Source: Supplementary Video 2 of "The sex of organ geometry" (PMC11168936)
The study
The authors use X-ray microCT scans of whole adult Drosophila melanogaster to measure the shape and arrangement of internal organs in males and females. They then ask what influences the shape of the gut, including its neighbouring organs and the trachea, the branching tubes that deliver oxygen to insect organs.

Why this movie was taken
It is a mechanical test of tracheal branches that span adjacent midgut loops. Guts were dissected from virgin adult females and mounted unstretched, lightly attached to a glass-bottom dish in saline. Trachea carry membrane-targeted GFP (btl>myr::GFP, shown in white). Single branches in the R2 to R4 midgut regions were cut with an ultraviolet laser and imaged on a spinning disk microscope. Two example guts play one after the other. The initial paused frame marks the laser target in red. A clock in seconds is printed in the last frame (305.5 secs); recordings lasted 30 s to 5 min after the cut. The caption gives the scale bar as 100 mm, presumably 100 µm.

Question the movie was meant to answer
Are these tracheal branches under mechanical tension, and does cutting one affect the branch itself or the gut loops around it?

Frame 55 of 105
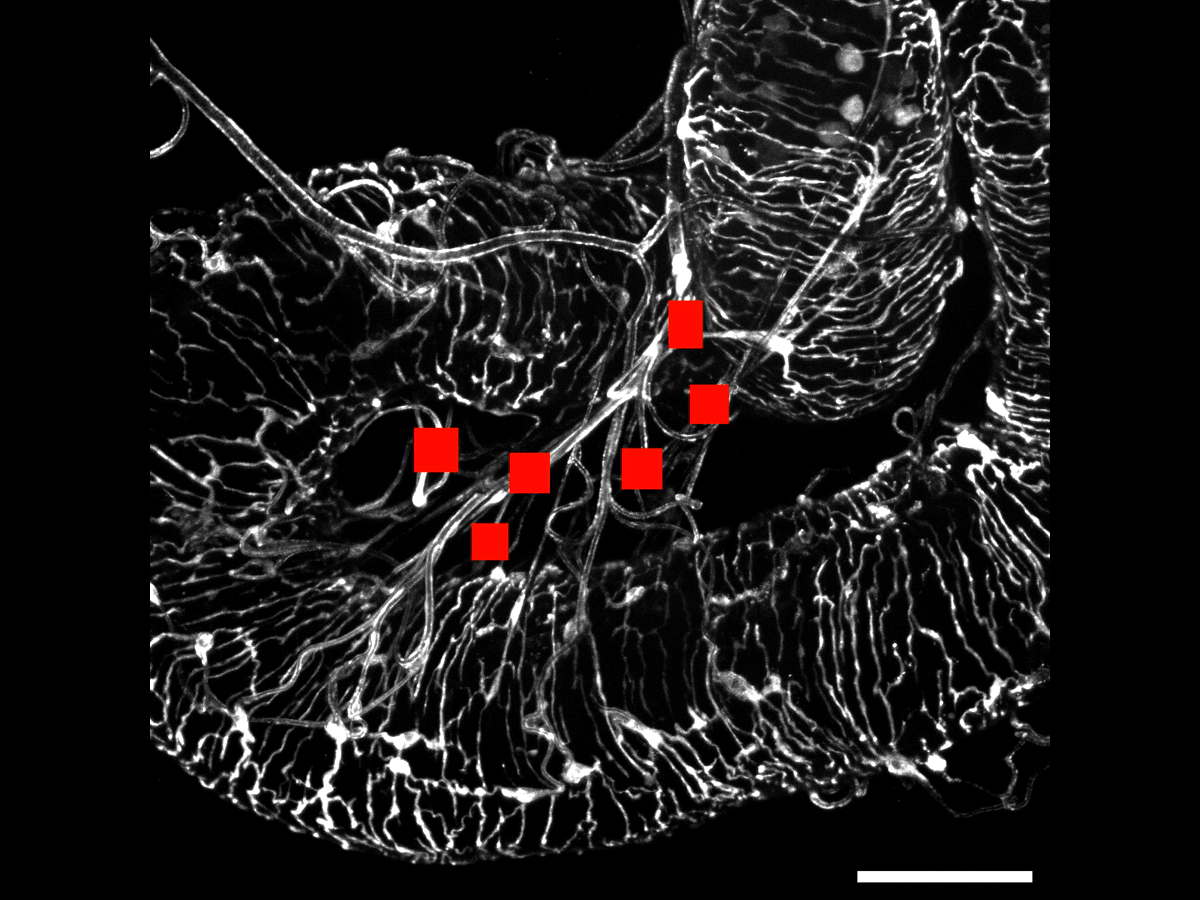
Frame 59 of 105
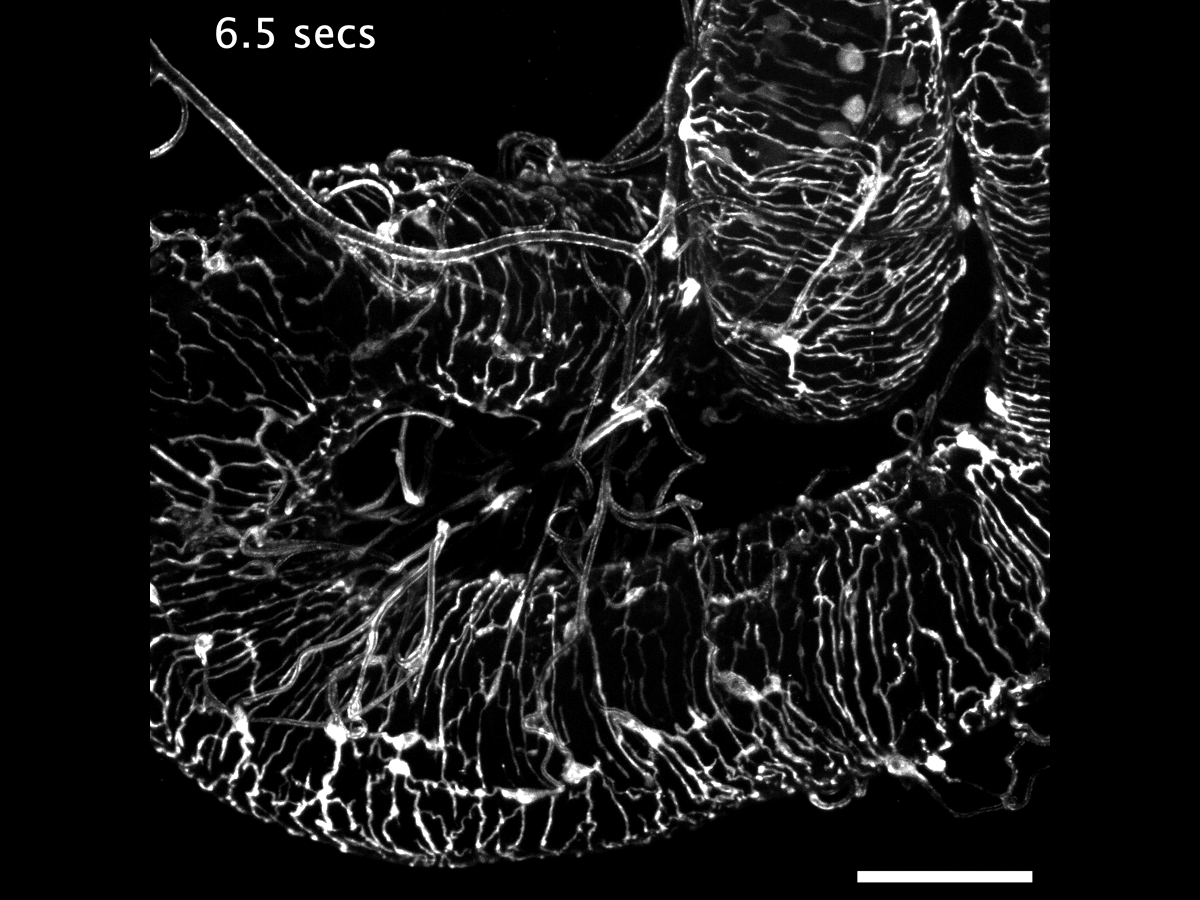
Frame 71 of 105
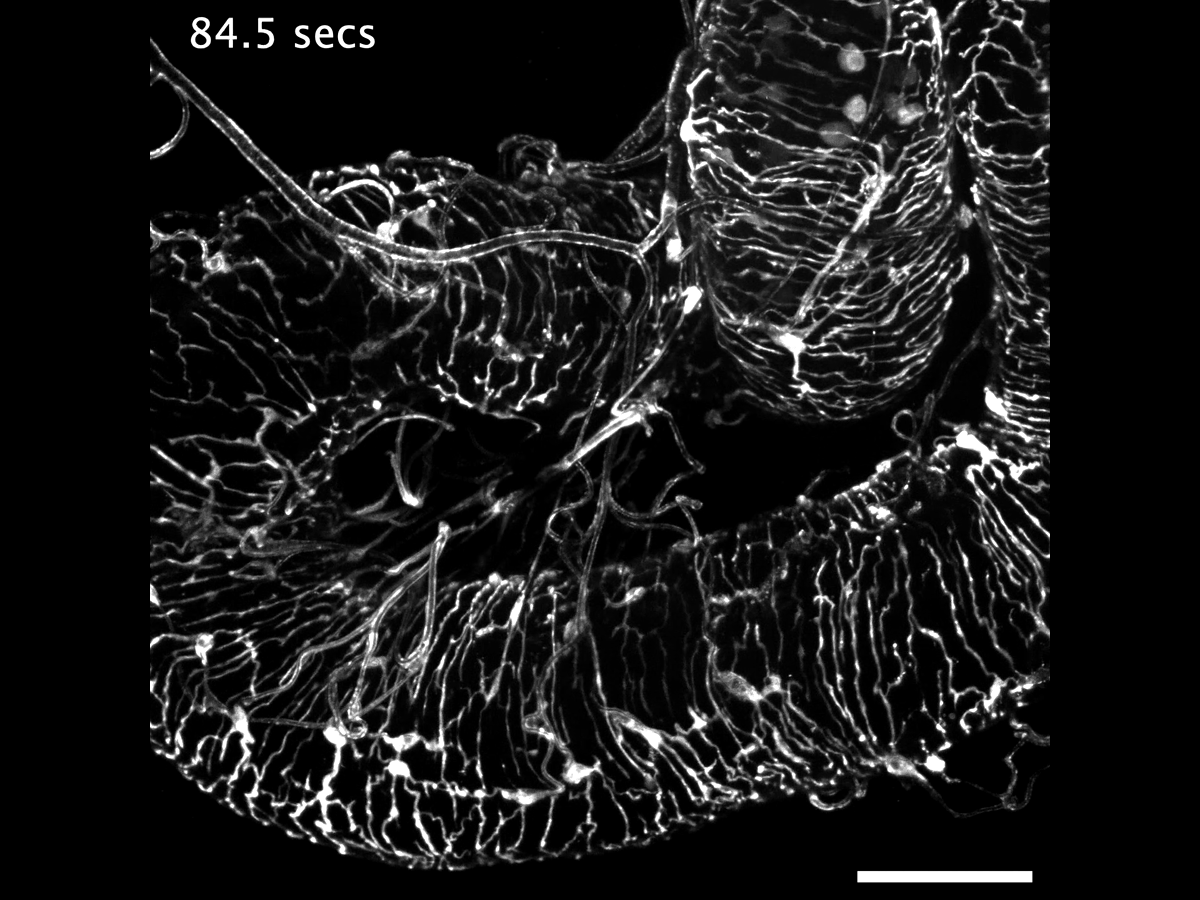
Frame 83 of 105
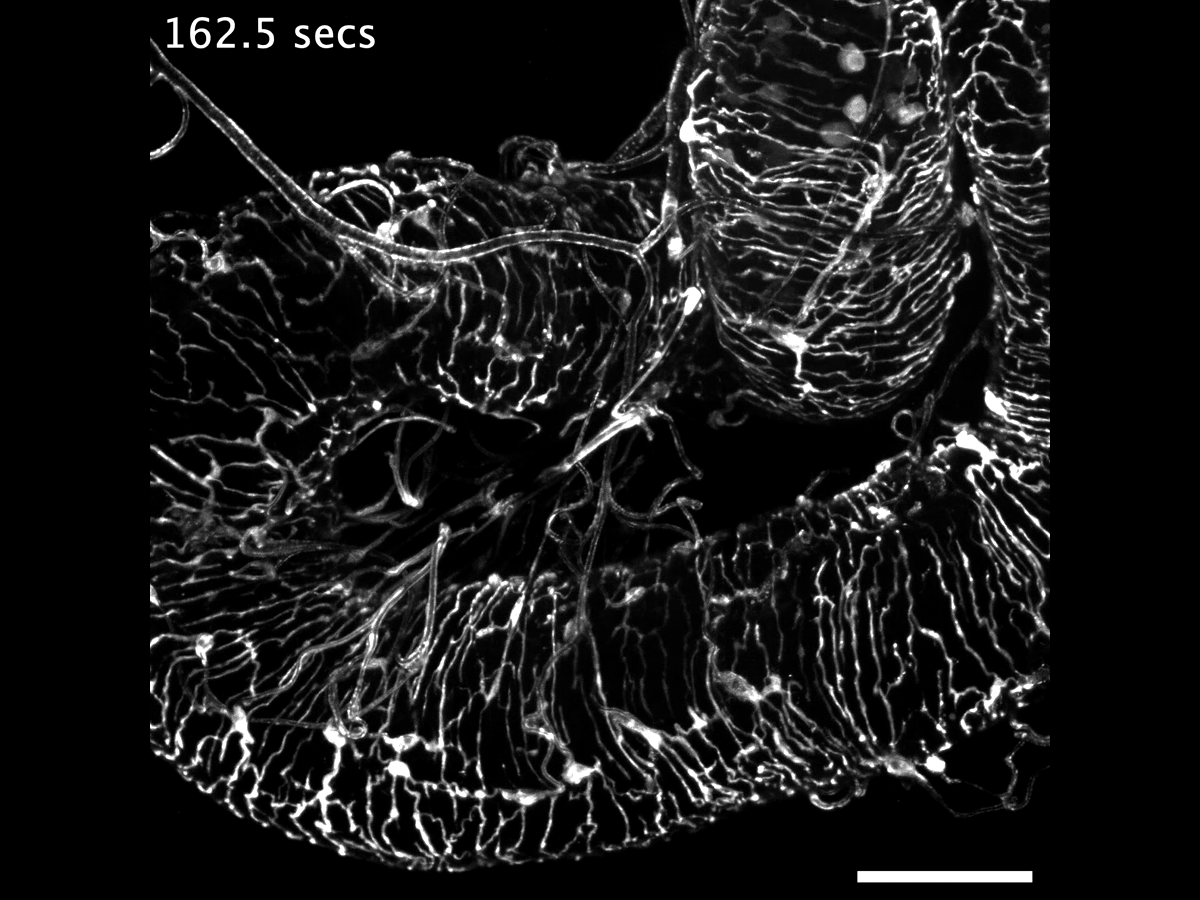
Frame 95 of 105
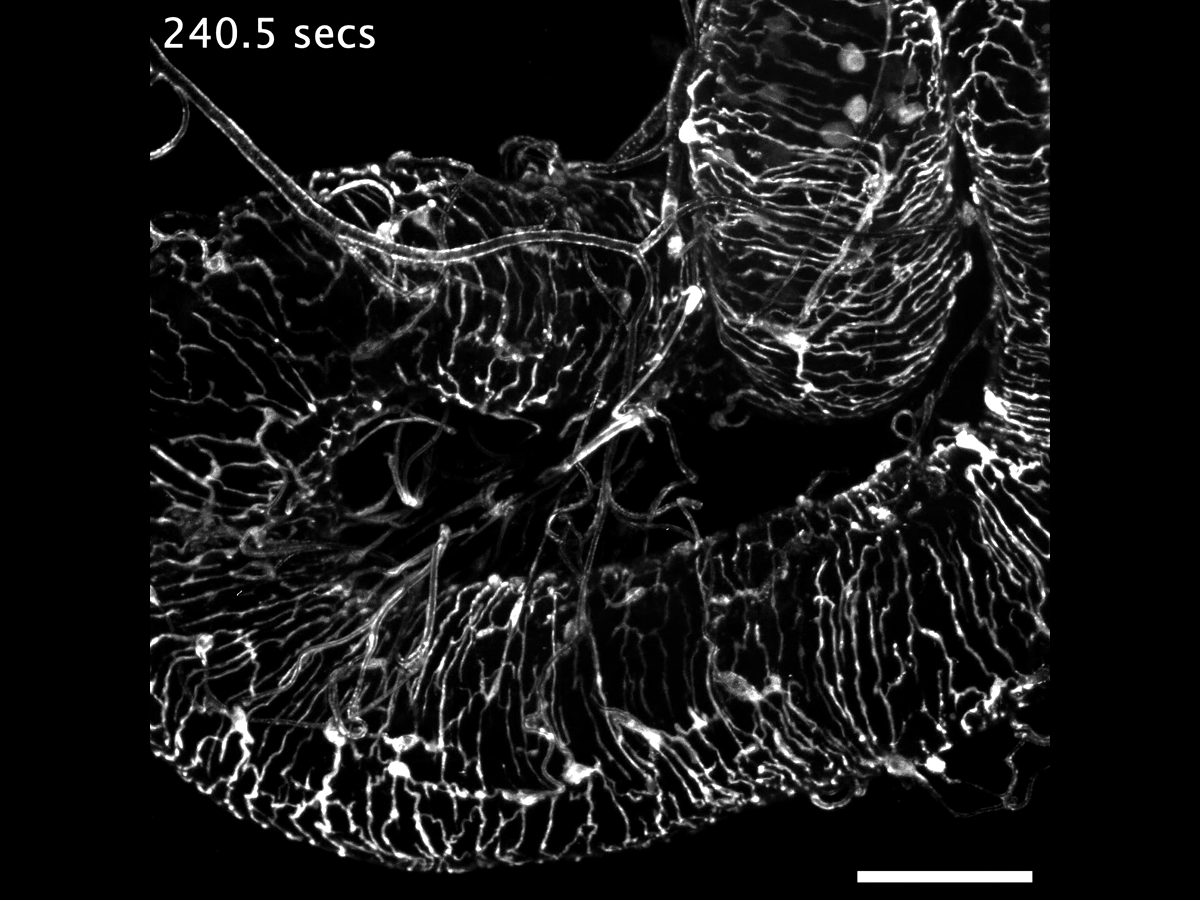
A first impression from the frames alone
The two loop edges flanking the bundle move in the same direction, as a local sideways shift or rotation, rather than springing apart. Seen: the bend, its star-shaped cell and its mesh move about 9 µm away from the severed bundle by 305.5 s. The near edge of the loop on the other side moves 2–3 µm toward the cuts, which is the same direction. The large trunk and the facing loop's near surface stay almost fixed. Inference: if the cut branches simply held two loops together, the two edges should separate. A shared direction with different amplitudes instead suggests that the cut unbalanced a sideways pull. Another element on the bend's far side, such as intact trachea, muscle or wall bending stiffness, may now draw both edges that way. The tether network could therefore set the angle of a bend as well as the spacing between loops. Swelling of the injured side remains an alternative.

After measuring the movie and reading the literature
Freed gut bend moves away from cut tethers
When several air tubes linking loops of one dissected fly gut were cut, a bend moved about 9 µm away while the edge of a neighbouring loop followed only 2–3 µm, so that gap still widened by about 7 µm, which fits the loop recoil the authors already report.

The cause cannot be settled from this file: it has no sham exposure, far-side cut, depth data, muscle marker or pre-cut series. One further test, run on request, came out against my earlier idea of a hinge-like swing.

The measured movements are real in this one gut. After several tracheal branches are cut between frames 58 and 59, the star-shaped cell on the bend moves 9.1 µm right by 305.5 s, and the left loop's near edge moves 2.3 µm right and 2.3 µm down. The large trunk moves 0.5 µm or less, and tracking jitter is 0.02 µm. The first reader's numbers stand.

The conclusion that the loops do not spring apart does not. Because the bend moves so much further, the distance to the left near edge opened by more than 0.5 µm in 490 of 504 window pairs. The left part of the lower loop separated in 351 of 360. On the other side the result differs: the right part of the lower loop is mixed (531 opened, 258 closed, of 864), and the right segment came closer in 415 of 432. The bend therefore left its neighbours on the cut side and approached those on the far side.

Is this a rotation? A whole-bend fit suggested a 1.9° turn. However, within the free part, rotation does not improve prediction of rows left out, and movement falls again at the tip. Some rows move more in the middle than at the sides, which could mean rolling, but others do not. Rotation or roll is open, not shown.

A severed branch ran leftward from the star cell, so rightward movement fits loss of that pull. The gut's own stiffness as the restoring force is inference. A far-side pull is less likely, since the gap there closes and a tether would slacken; but a branch across the bend survives, and the early lead of the cut side (5 of 6 rows) shrinks to 3 of 6. Swelling from the laser sites explains only 10–14% overall, although the bend and lower loop taken alone do move outward. Most of the movement is slow creep, so muscle relaxation may contribute.

The other gut shows no such opening. The paper labels this clip as gut loop recoil, seen in 8 of 25 guts; the figures opened do not plot it. What is new is only the direction and time course in one gut.

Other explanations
1. Far-side pull on both edges (the reader's idea), about 15–20%. For: a thin branch crosses the bend to a cell by the right segment and survives; that cell moves (5.1, -3.5) µm; left-side lead is lost in 3 of 6 rows by the end. Against: the right segment barely moves, and its distance to the bend closes in 415/432 pairs, which would slacken a tether there. The tension of that branch was not measured.

2. Swelling radiating from the laser sites, about 5%. Against: global source fits explain 10–14%; 95% of left-loop windows move towards their nearest cut; bend dilation -0.4%. For: a source term alone explains up to 57% of the bend and 54% of the lower loop, and 88% and 96% of their windows move outward. These also fit separation. The lower loop dilates by 0.6%.

3. Stage drift or focus, under 3%: trunk and most static patches within 0.5 µm. Tilt in z not excluded.

4. Muscle contraction or relaxation, about 10% as main cause, more for the slow phase. Against: no reversal or wave at tracked points. Not directly testable.

5. Swing angle or roll as a component. For: a mid-peaked profile in some rows, e.g. 7.0, 9.7, 5.3 µm at y 276–324. Against: not in all rows (y 324–372 falls from left to right); no held-out gain from rotation.

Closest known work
Nearest: PMC11168936 (opened, passages): the same cut in the same gut, reported as gut loop recoil (8 of 25). Left as new: only the measured direction, unequal amplitude and creep in one gut.

PMC5902462 (opened, passages): cutting the chick embryonic gut loop from the vitelline duct and artery releases tension, and the gut coils within about 10 min. Same: slow movement after an external tether is cut. Differs: embryonic chick, coiling.

PMC12618383 (opened, passages): a growth simulation in which a one-sided restraint twists a bent gut tube. No cutting.

PMC5997448 (opening of abstract only): embryonic fly hindgut twisting by cell sliding.

PMC3335276: not in the open collection.

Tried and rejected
Hinge-like rotation of the free part: no held-out gain, shift falls at the tip; the earlier 70% to 89% gain depends on the top rows. Radial swelling as a global account: 10–14%. Global drift. 'Not springing apart': opened in 490/504 and 351/360 pairs, though not on the right side. Repeat in gut 1: none. Single-step search gave spurious large vectors on bundle stumps, not used as wall motion.

